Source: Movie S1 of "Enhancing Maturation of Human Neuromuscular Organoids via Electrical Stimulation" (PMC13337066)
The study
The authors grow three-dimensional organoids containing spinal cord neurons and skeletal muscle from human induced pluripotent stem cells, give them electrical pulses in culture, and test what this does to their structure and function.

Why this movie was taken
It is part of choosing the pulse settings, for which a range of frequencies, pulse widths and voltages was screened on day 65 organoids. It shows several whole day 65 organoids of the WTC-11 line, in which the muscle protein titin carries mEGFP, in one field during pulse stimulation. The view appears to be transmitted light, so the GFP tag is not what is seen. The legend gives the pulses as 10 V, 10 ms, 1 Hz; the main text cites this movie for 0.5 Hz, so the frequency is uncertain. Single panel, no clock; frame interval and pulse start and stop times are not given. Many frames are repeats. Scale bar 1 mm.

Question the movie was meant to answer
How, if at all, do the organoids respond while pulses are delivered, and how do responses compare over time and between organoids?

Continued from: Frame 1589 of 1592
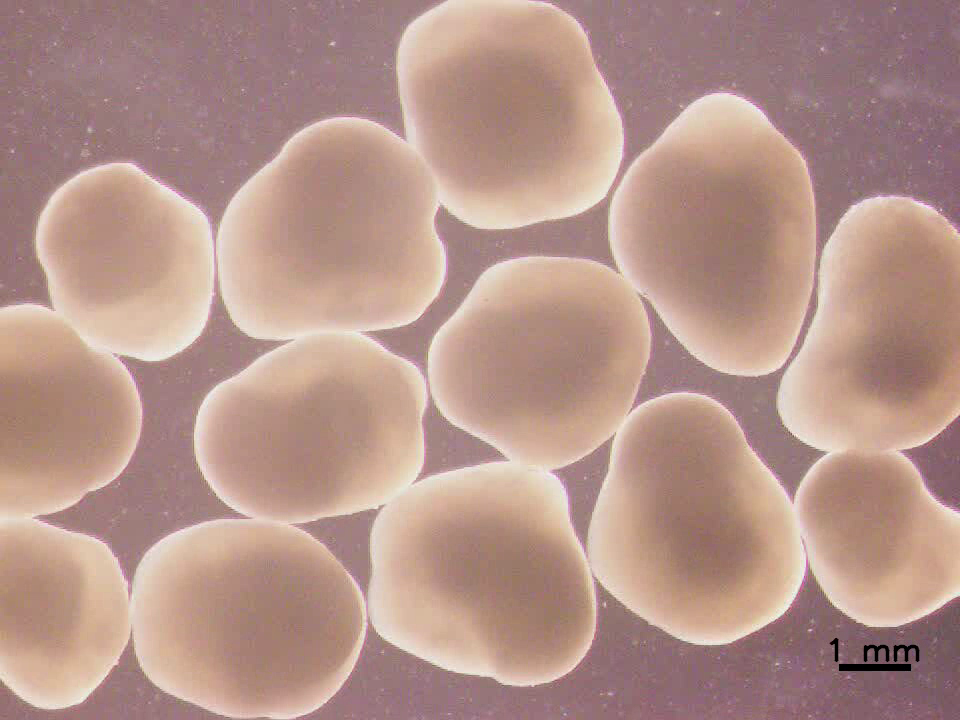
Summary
Field pulses can excite motor axons or depolarise muscle fibres directly. Either route releases calcium and lets myosin shorten sarcomeres, and calcium reuptake then relaxes them. Up to about frame 274 the organoids are still, to within roughly 5 micrometres. Then nearly all of them twitch together, and they twitch again about every 26.2 frames to the end: 51 contractions, none missed. Each rises within one or two distinct images and relaxes over most of the interval.

The movements are small, about 10 to 30 micrometres at the most mobile margins, or 1% or less of an organoid's width, so single widely spaced images look like rest. Organoids move in different directions, and some bend locally while their other margins stay still, so this is neither camera shake nor a uniform push. Twitches stay separate, with no tetanus, large contracture or swelling.

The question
The organoids respond with regular, synchronous twitches. The sudden shared onset and strict rhythm strongly support one twitch per pulse, although pulse times are not shown. In the paper's curare movie, whose stimulation period is labelled, movement likewise starts within about ten frames of the label. Without a clock, 0.5 and 1 Hz cannot be told apart here.

Over time, the first twitch is the largest. Movement is about a third smaller late in the movie than in the first few beats in most organoids, with most of the loss early and then a near-plateau. Organoids differ: the lobed bottom-row, oval, far-right and small neighbouring organoids move most (local movements above about 20 micrometres), while the topmost, central and lower corner ones stay around 10 or less. Neighbours may push the weak ones, so their own contraction is less certain.

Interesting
First, the oval organoid's free margin moves by 20 to 30 micrometres while its opposite margin stays within about 3, and the lobed organoid bends. This local pattern is certain; that it reflects muscle gathered on one side is probable. Imaging the titin tag during pulses, then mapping fibres in the same organoid, would test it.

Second, several organoids do not return fully to their starting shape between twitches, while the twitch itself shrinks. The far-right organoid's upper margin fades from nearly 20 to about 5 micrometres and rests about 18 micrometres further in. Residual tone with fatigue would explain this, but so would tilting or drift. Force measurement, a pulse-free recovery period and a myosin inhibitor would separate them.

Third, the route of excitation stays open. In related human neuromuscular cultures, curare blocks contractions driven by motor neurons (PMC10730704). In the paper's own curare movie, the paced rhythm continues after curare with only modestly smaller movement, which suggests that direct fibre excitation contributes. The stated dose is low (10 nM), and movement here declines without any drug, so this is only suggestive. A full curare block, then tetrodotoxin, with pulse width varied, would test it.

Particles also stream past the organoids before and during twitching, and slow near the far-right one's margin. The flow therefore does not depend on contraction; whether twitching stirs the slow surface layer is unknown.

